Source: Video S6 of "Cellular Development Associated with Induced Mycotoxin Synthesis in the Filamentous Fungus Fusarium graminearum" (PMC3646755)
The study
The authors tag proteins of the filamentous fungus F. graminearum with fluorescent proteins and image live cells to learn where in the cell enzymes and a transporter connected with trichothecene toxins are located.

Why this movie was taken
Peroxisomes have been implicated in secondary metabolite synthesis in other fungi, so a doubly tagged strain, PH-1Pex3::GFP/Tri4::RFP, was made. Green is Pex3p::GFP, a peroxisomal membrane assembly protein that marks peroxisomes. Red is Tri4p::RFP, a trichothecene biosynthetic enzyme that marks organelles the authors provisionally call toxisomes. Cells were grown in trichothecene biosynthesis inducing (TBI) medium; the caption says for 36 h. Live wet mount, spinning disk confocal, single panel with both channels overlaid. Printed clocks are in seconds: upper right for GFP, lower left for RFP. The two channels are captured about 0.4 s apart; 71 frames cover about 58 s, roughly 0.8 s per frame. Scale bar 10 µm.

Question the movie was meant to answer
Where are the green and red labels relative to each other, and how does each behave over time?

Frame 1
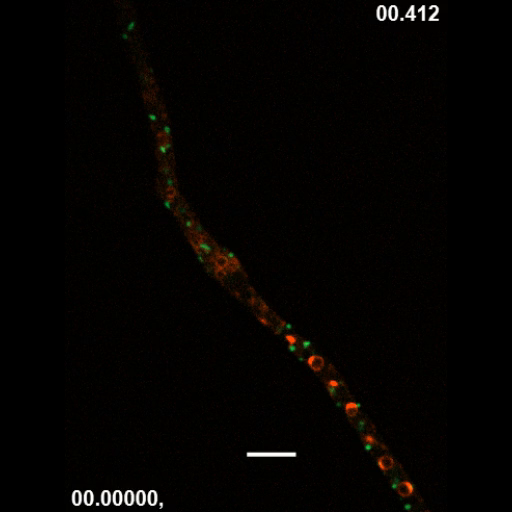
This is a living hypha of *F. graminearum* in toxin-inducing medium, with two organelle systems sharing its cytoplasm. Tri4p is a cytochrome P450 that oxygenates trichodiene early in trichothecene synthesis. As a P450 it is expected to sit in a membrane, and later work in this fungus places it in remodelled endoplasmic reticulum (ER): thickened spheres and crescents around nuclei, and smaller ovoid bodies away from them (PMC5347122). Pex3p helps insert proteins into the peroxisomal membrane. Peroxisomes break down fatty acids to acetyl-CoA, a possible toxin precursor, and in other fungi they house steps of secondary metabolism. The experiment asks whether Tri4p resides in peroxisomes, and whether the two organelles move together.

The hypha is already induced, but unevenly. In its lower stretch Tri4p is concentrated in hollow spheres about 3 µm across, some thickened on one side into a crescent, and in compact bodies. By comparison with that later work, the spheres are probably swollen perinuclear ER with an unlabelled nucleus as the dark interior, and the compact bodies peripheral ER. Farther up, Tri4p is weaker and more diffuse, with only faint rings. The change is abrupt, so a septum may separate compartments at different stages, though none is visible.

Peroxisomes are small puncta, roughly 1 µm or less, in both stretches. Several sit against Tri4p bodies, but the labels hardly overlap, so Tri4p appears to occupy a separate organelle. One frame cannot show whether those contacts last.

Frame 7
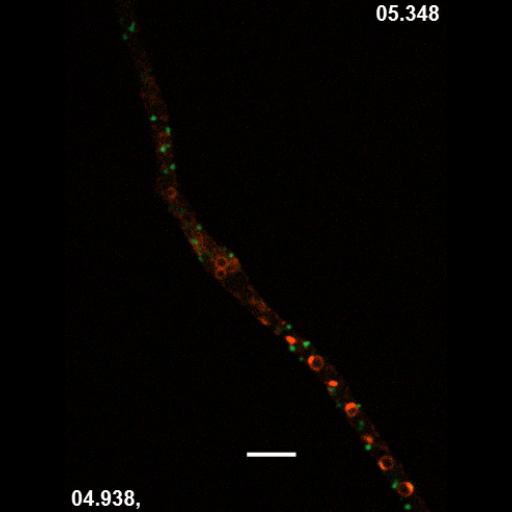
The two organelle systems differ in mobility, and so do the two stretches of hypha. In the upper stretch one peroxisome just beyond the bend travels about 3 µm in roughly 4 s, around 0.7 µm/s and steadily away from the swelling, while the Tri4p ring beside it stays put. An elongated peroxisome just above the swelling also travels: after a short step toward the swelling it moves about 3 µm away from it between 1.2 and 4.5 s, near 0.9 µm/s, dimming and becoming more compact as it goes. Two organelles moving past stationary neighbours argue against bulk cytoplasmic flow and suggest active transport. In other filamentous fungi peroxisomes move along microtubules, often by hitchhiking on motor-driven early endosomes (PMC5176036), though neither is labelled here. A third peroxisome, near the bend, disappears, probably by leaving the focal plane.

In the lower stretch both the strong Tri4p spheres and the peroxisomes hold their positions, so their contacts last at least 5 s. Shared immobility could explain this without tethering. Two Tri4p rings in the swelling look crisper, probably from slight focal movement rather than new assembly.

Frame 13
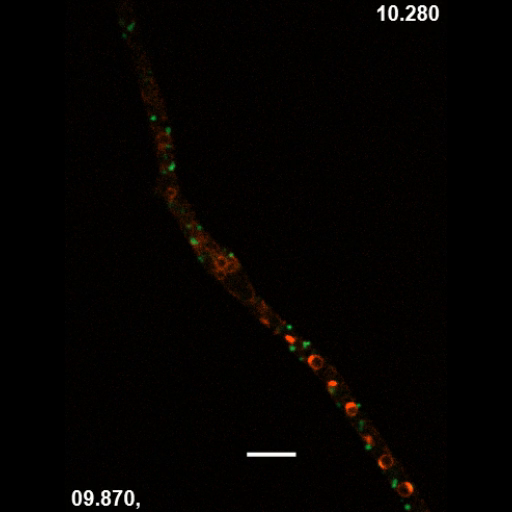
Peroxisome transport in the upper stretch runs in both directions. One peroxisome above the bend, still until about 7.0 s, travels nearly 5 µm toward the swelling in 2.5 s, close to 2 µm/s, the opposite way to the earlier travellers. It then stops against the peroxisome that had itself just come to rest near the cell edge, while the Tri4p ring just beyond stays put. Reversed, start-stop movement strengthens the case for motors over flow. In *Aspergillus nidulans*, long peroxisome runs average about 1.7 µm/s (PMC9882315), so this speed fits microtubule transport. The two now appear as one spot, but contact cannot be told from fusion at this resolution.

Tri4p also rearranges slowly within the swelling. The lower of the two touching rings loses definition as a large dark oval with a faint Tri4p outline becomes clear beside it. This is probably a vacuole shifting or entering the focal plane, with Tri4p in surrounding membrane or cytoplasm; a nucleus is less likely at this size.

Farther down, the strong Tri4p spheres and their adjacent peroxisomes barely move, extending those contacts to about 10 s with the labels still largely separate.

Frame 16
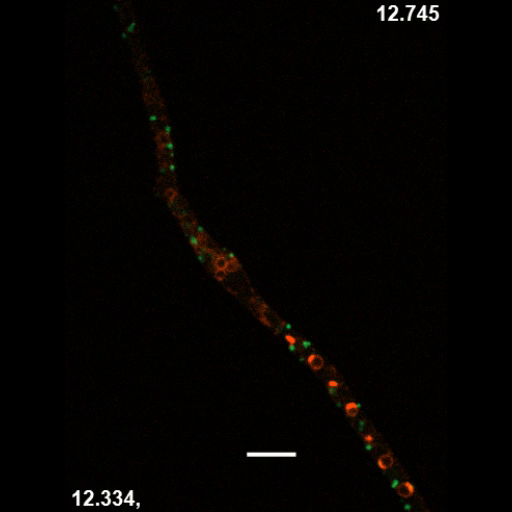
The peroxisome pair above the bend separates again, so those two organelles had touched or overlapped without fusing. One stays at the cell edge while the other leaves in the opposite direction to its arrival, away from the swelling. It moves along the cell edge at first near 1.4 µm/s and then faster, covering about 4 µm in 2.5 s, and arrives where a faint peroxisome had been. Which member of the pair left cannot be told. A reversal within seconds beside a stationary neighbour again favours transport on tracks, perhaps by motors of opposite polarity.

Above the bend, a diffuse Tri4p area resolves into the outline of a second ring. In the swelling, the lower Tri4p ring regains its outline, making a cluster of three, as the large oval's outline fades. These changes support the earlier reading that organelles are tilting or shifting through the focal plane; assembling and dismantling Tri4p membrane this fast is unlikely.

The strong Tri4p spheres in the lower stretch and their neighbouring peroxisomes remain essentially in place, still distinct after nearly 13 s.

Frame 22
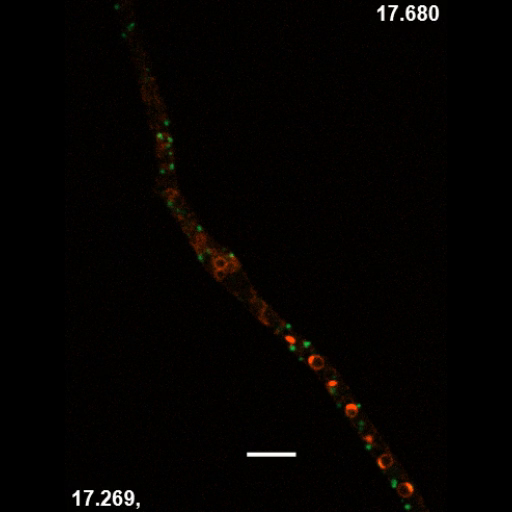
Peroxisomes above the bend move in opposite directions within one narrow stretch of cytoplasm, which bulk flow can hardly explain. First, two along one cell edge, probably including the recent traveller, shift about 1.3 µm away from the swelling and stop. Then one at the opposite edge, still until about 14.4 s, travels some 3.5 µm toward the swelling, peaking near 2 µm/s, and halts against a Tri4p ring. That peak lies within the range of microtubule-based peroxisome runs in *Aspergillus nidulans*, where they ride on early endosomes (PMC9882315). The ring stays put while the peroxisome approaches, so a mobile peroxisome can arrive at Tri4p membrane without carrying it along; capture or chance cannot be distinguished yet.

Another peroxisome leaves the edge just above the swelling after 14.4 s, dims, and one brightens by 17.7 s about 8 µm away, just below the bend. Faint, blurred signals lie at intermediate positions in the frames between, so this is probably one organelle making a long run away from the swelling, near 2.5 µm/s and partly out of focus.

The swelling's three-ring Tri4p cluster persists, and the lower stretch's Tri4p spheres and neighbouring peroxisomes remain nearly motionless, still distinct after almost 18 s.

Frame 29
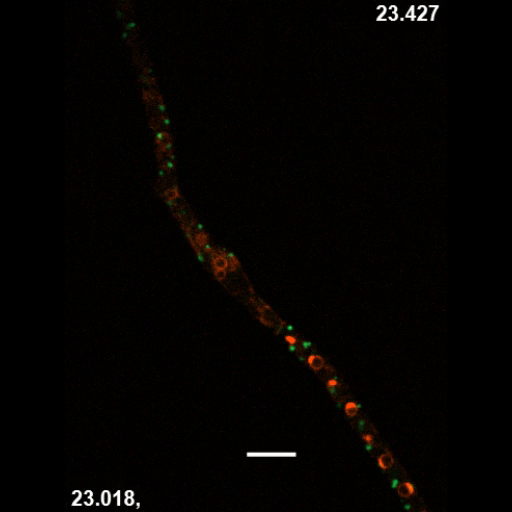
Peroxisomes can leave Tri4p membrane as readily as they reach it. Above the bend, a peroxisome lying against one side of a faint Tri4p ring begins to slip away after about 18.5 s, moving slowly at first and then near 1.1 µm/s. At 21.0 s it is partway to a stationary peroxisome about 3.5 µm farther from the swelling, and by 21.8 s the two overlap as one brighter spot. The spot then elongates, and by 23.4 s one of the pair has moved on, about 3 µm beyond, near 2 to 3 µm/s. Which one is unclear, but the directed movement continues the same way. The ring stays put with another peroxisome still at its opposite side, so neither organelle tows the other. The departing peroxisome had been there only since about 14 s, so this contact was short-lived.

Below the swelling, a faint Tri4p outline closes around a dark oval, probably a vacuole or nucleus entering focus.

In the lower stretch, Tri4p spheres and adjacent peroxisomes barely shift, so those contacts now span 23 s, with the labels still distinct.

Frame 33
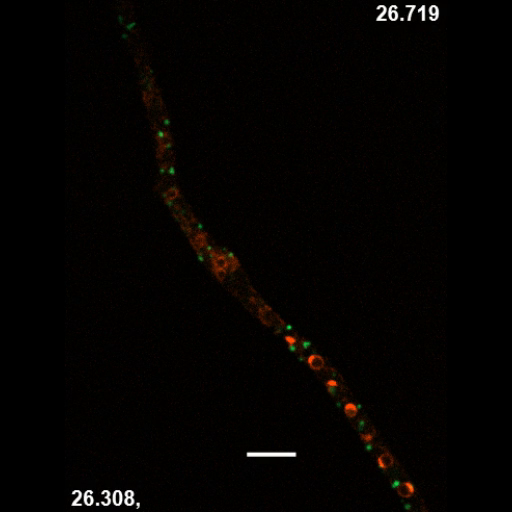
Directed peroxisome movement in the upper stretch continues, with one fast run and one slow one. Of the two peroxisomes about 3 µm apart above the bend, the outer one keeps running away from the swelling for another 5 µm or so by 25.9 s, at roughly 2 µm/s, dimming to about a third of its brightness, and then stays faintly visible at its new position. The dimming is probably a partial loss of focus, and the run continues the departure that began at the Tri4p ring, whichever of the pair is moving. Its partner stays put. Over 8 µm in one direction past stationary organelles is hard to explain by diffusion and fits transport along a track.

Nearer the bend, another peroxisome creeps about 1.3 µm the opposite way over 3.3 s, ending nearly level with a peroxisome at the other cell edge. At about 0.4 µm/s, this could be slow transport or simply drift.

Tri4p membranes do not follow either peroxisome. The swelling's rings only change in clarity, and the lower stretch's Tri4p bodies and neighbouring peroxisomes keep their arrangement, extending those contacts to almost 27 s without the labels merging.

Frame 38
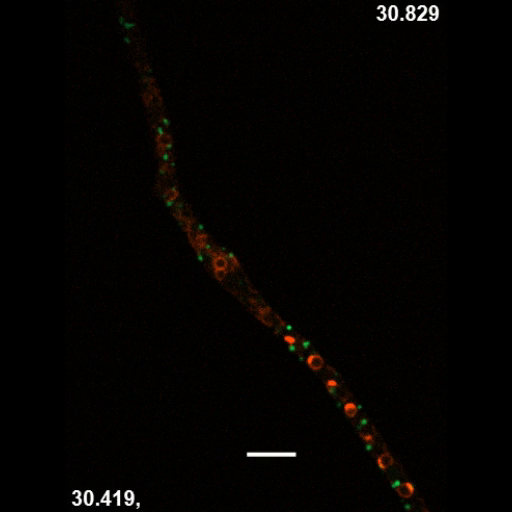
One peroxisome above the bend shifts from slow to fast transport. It creeps about 0.8 µm away from the swelling over the first 1.6 s, at roughly 0.5 µm/s. It then covers a further 2.5 µm or so by 30.0 s, near 1.5 µm/s, and stops short of another peroxisome beside a Tri4p ring. Its neighbour at the opposite cell edge stays put and dims, so the cytoplasm around them is not moving as a whole. A slow start followed by a run suggests a cargo engaging its motor or carrier, although the slow phase could be drift.

At the far side of that Tri4p ring, the peroxisome that docked at about 17 s holds its place until 30.0 s and then begins to move off, 0.6 µm away from the swelling by 30.8 s. A contact of some 13 s is therefore not necessarily permanent, and the ring does not follow. In the swelling, two touching rings become crisp while the third loses its outline, probably through a small focal shift, since total Tri4p does not obviously rise.

The lower stretch's Tri4p bodies and most adjacent peroxisomes hold their arrangement, with labels still distinct after almost 31 s. One diffuse peroxisome signal between a thick-sided sphere and a compact body becomes a bright, compact spot between 30.0 and 30.8 s, most likely by shifting into focus.

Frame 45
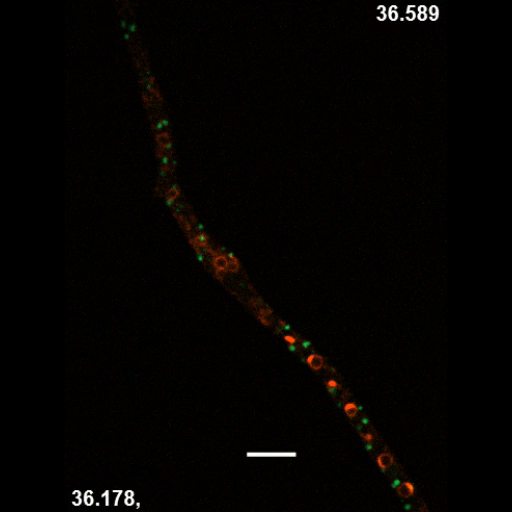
Peroxisome transport continues in the upper stretch, and one peroxisome now moves onto Tri4p membrane rather than beside it. Just above the swelling, a peroxisome holds still until about 34.9 s, then runs roughly 1.5 µm away from the swelling in 0.8 s, near 2 µm/s. It slows over the next 0.8 s and ends overlying a Tri4p-rich patch. The patch does not move with it. The two signals overlap there, but this is probably one organelle lying above or below the other rather than Pex3p entering Tri4p membrane, since the peroxisome arrived as an intact spot.

Above the bend, the peroxisome that had been docked at a Tri4p ring completes its departure, going about 1.5 µm farther from the swelling within 1.6 s. It stops beside another peroxisome by 32.5 s and stays there about 4 s, still resolved as a separate organelle, so Tri4p membrane had not held it permanently. Far up the hypha, a single peroxisome moves almost 2 µm toward the swelling by 33.3 s and returns by 36.6 s, a reversal that bulk flow would not produce beside stationary neighbours.

In the swelling, one Tri4p ring regains its outline in the last 0.8 s while another fades, again suggesting shifts in focus. The lower stretch's Tri4p bodies and neighbouring peroxisomes keep their arrangement to almost 37 s.

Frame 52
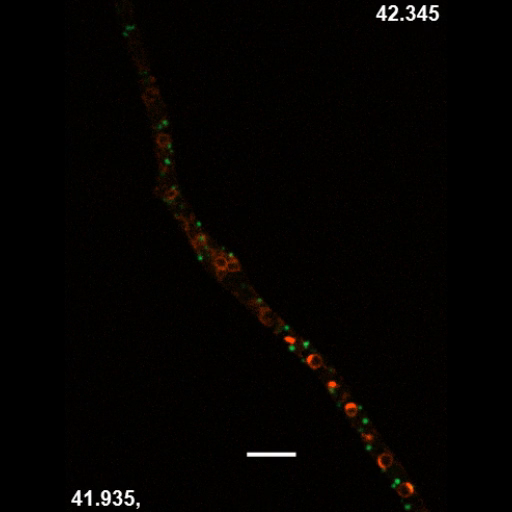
Peroxisome transport in the upper stretch continues mainly through faint organelles. Along the cell edge above the bend, a dim peroxisome moves about 2.5 µm away from the swelling between 38.2 and 41.5 s and stops close to one beside a Tri4p ring. Far up the hypha another travels more than 2 µm the same way from 38.2 to 40.7 s, dimming as it goes. Brighter neighbours stay nearly still, so these look like individual runs.

The peroxisome on the Tri4p-rich patch above the swelling remains there, wavering by about 1 µm and becoming dimmer. A 6 s stay outlasts a chance crossing at its arrival speed and could reflect tethering, but release from its motor or carrier would look the same.

Below the swelling, a peroxisome becomes distinct by 39.9 s beside a weak Tri4p body and stays there. It was probably a faint one rising into focus, as no approach is seen. That Tri4p body now shows a darker centre, and the ring above the bend that a peroxisome left earlier keeps its outline without it, so the ring does not depend on that contact.

In the lower stretch, an elongated peroxisome signal beside a Tri4p crescent now resolves into two spots, more likely neighbours reorienting than division. Tri4p bodies there stay fixed, with the labels distinct after 42 s.

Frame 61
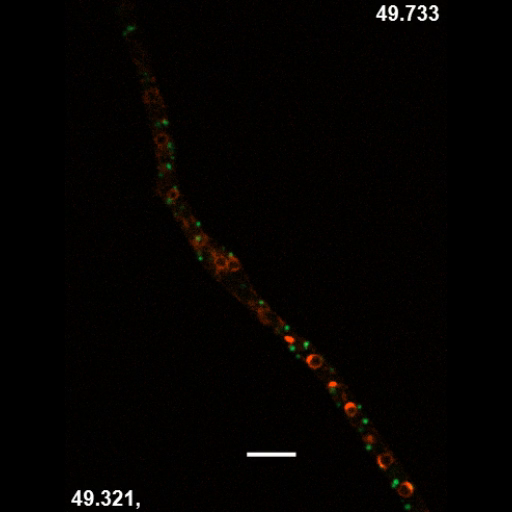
Peroxisome movement in the upper stretch is limited to short steps toward the swelling. One peroxisome above the bend holds until 45.6 s, moves about 1.4 µm toward the swelling in 0.8 s, near 1.7 µm/s, and then holds again. A faint one at the cell edge follows the same direction by about 1 µm between 47.3 and 48.9 s. The peroxisome that ran onto the Tri4p-rich patch is still there, brightening again by 44.8 s, so its earlier dimming was probably a focal shift. Its stay is now about 13 s, no longer than the contact that another peroxisome made and broke at the ring above the bend, so attachment is not established; a cargo that had simply lost its motor would also remain.

Peroxisomes in the lower stretch may move too. A faint peroxisome at the edge of a large Tri4p sphere appears to leave it between 48.1 and 49.7 s, moving roughly 1.4 µm toward a compact Tri4p body, while the sphere stays put. A second peroxisome entering focus is possible. If it is one organelle, transport operates here too, and contact with a strong Tri4p sphere is not always permanent.

Near the lowest sphere, the two peroxisome spots again read as one, supporting reorientation over division. Other contacts persist, with the labels distinct after almost 50 s.

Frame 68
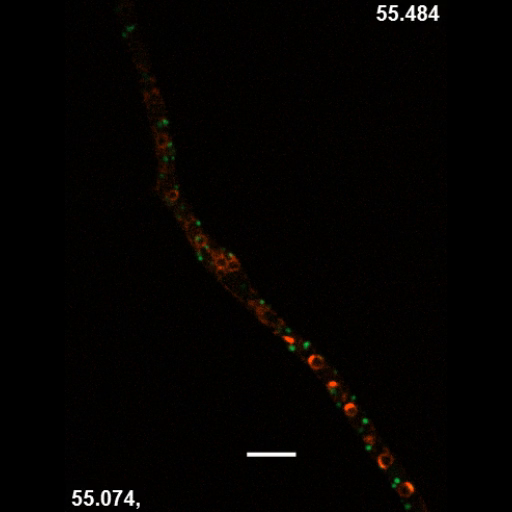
Peroxisome transport clearly operates in the lower stretch too. A peroxisome at the thin rim of one thick-sided Tri4p sphere shifts slightly by 50.6 s, then moves about 1.3 µm in 0.8 s toward the swelling, while the sphere stays put. Its path follows the sphere's flank, and it stops some 2 µm from its start, with its centre about 1 µm beyond the thick side, and holds there. It has therefore given up its former contact site within a second or two, but it remains close enough that complete separation is not certain. The faint peroxisome that seemed to leave the large sphere earlier moves slightly farther, and by 51.4 s is no longer distinct from its neighbour. That supports one travelling organelle, although loss of focus is possible.

Above the bend, a peroxisome held until about 51.4 s moves roughly 1.5 µm away from the swelling by 53.0 s. The one on the Tri4p-rich patch has stayed about 19 s. The patch now reads as a ring, but tethering remains unproven.

The pair near the lowest sphere resolves again, favouring two reorienting organelles. Tri4p bodies remain fixed and largely distinct from peroxisomes.

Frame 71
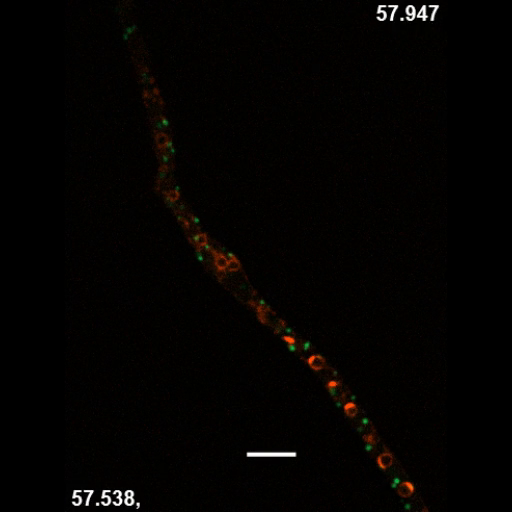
Peroxisome transport continues to the end of the movie, with one short run in the upper stretch. Above the bend, a peroxisome at the cell edge moves about 1.4 µm away from the swelling over 1.6 s, near 0.9 µm/s, then stops just short of a stationary neighbour. The nearby Tri4p ring does not follow.

The peroxisome that ran onto the Tri4p-rich patch has now stayed about 21 s. As the patch resolves into a clearer ring, the peroxisome lies at its rim, which fits contact with the outside of a Tri4p organelle better than Pex3p mixing into its membrane. In the swelling, two rings sharpen and a faint third reappears, probably through another focal shift.

In the lower stretch, Tri4p bodies and peroxisomes hold still. Over 58 s, Tri4p organelles stay largely fixed while peroxisomes come and go, so the two appear to be separate organelles. Close contact might still allow metabolite exchange, but this movie cannot test that.

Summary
This toxin-induced hypha keeps Tri4p and peroxisomes in organelles that behave differently. Tri4p, expected to be membrane-bound, outlines hollow spheres about 3 µm across and compact bodies. Nuclear labelling in later work shows that such spheres and crescents are remodelled ER around nuclei, while ovoid bodies are not (PMC5347122); nuclei are unlabelled here. Tri4p is strong in the lower stretch and weaker and more diffuse above. These bodies stay in place for all 58 s, and rings that fade and return (12.7, 36.6, 57.9 s) probably shift through focus.

Peroxisomes pause, run and reverse. Above the bend they move at about 0.7 µm/s by 5 s, run the opposite way at nearly 2 µm/s by 10 s, and pass in both directions within one narrow stretch by 18 s. This favours motor transport over flow; in other fungi it uses microtubules, often by hitchhiking on early endosomes (PMC5176036). One leaves a Tri4p ring after 18.5 s and meets a neighbour by 21.8 s; one of the two runs on to about 12 µm from the ring by 25.9 s. Another docks at the same ring by 17 s and leaves after 30.0 s. A third reaches a Tri4p-rich patch by 36.6 s and stays about 21 s. Lower-stretch peroxisomes move little until about 48 to 52 s, when one runs along a Tri4p sphere and stops just beyond it.

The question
The movie answers the question clearly for this hypha: peroxisomes and Tri4p organelles are largely distinct, often adjacent, and move differently. Adjacency without merging is visible in the lower stretch at 0.4, 26.7 and 57.9 s. Peroxisomes move while Tri4p bodies stay, with departures from Tri4p membrane by 21.8 and 32.5 s. The overlap from 36.6 s is better explained by contact, as the peroxisome lies at a ring's rim by 57.9 s. The 0.4 s channel delay could displace a fast peroxisome by about 0.8 µm, but not stationary neighbours. Whether contacts are functional is only partly answered: one hypha and one focal plane cannot separate tethering from crowding.

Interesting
1. Contact times vary widely: some last all 58 s, while two at one ring above the bend lasted about 5 and 13 s before the peroxisome left. This could mean a subset is tethered, perhaps for passing toxin precursors. Confidence is low, since narrow cytoplasm forces proximity. Test by comparing dwell times with randomised positions, in 3D, with and without induction and after microtubule depolymerisation.

2. The crescents on strong Tri4p spheres keep nearly the same orientation from 0.4 to 57.9 s, so these spheres do not visibly rotate. The persistence is clear; its cause is not. Tri4p-rich ER is probably thickened on one side of a nucleus, as in nuclear-labelled hyphae (PMC5347122), and an anchored nucleus would also explain why the spheres stay in place. Test with nuclear and ER markers in moving cells, electron microscopy, and FRAP of crescent versus thin rim.

3. Strong Tri4p and low peroxisome mobility coincide in the lower stretch. Neighbouring compartments may differ in induction or age: in other induced hyphae, subapical cells carry spheres and crescents while tip cells keep thin reticulate ER (PMC5347122). Alternatively, large Tri4p bodies may obstruct transport. The Tri4p difference is clear, the mobility difference moderately so, and any causal link speculative. Test by staining septa and tracking peroxisomes in many hyphae through induction, with microtubules labelled.

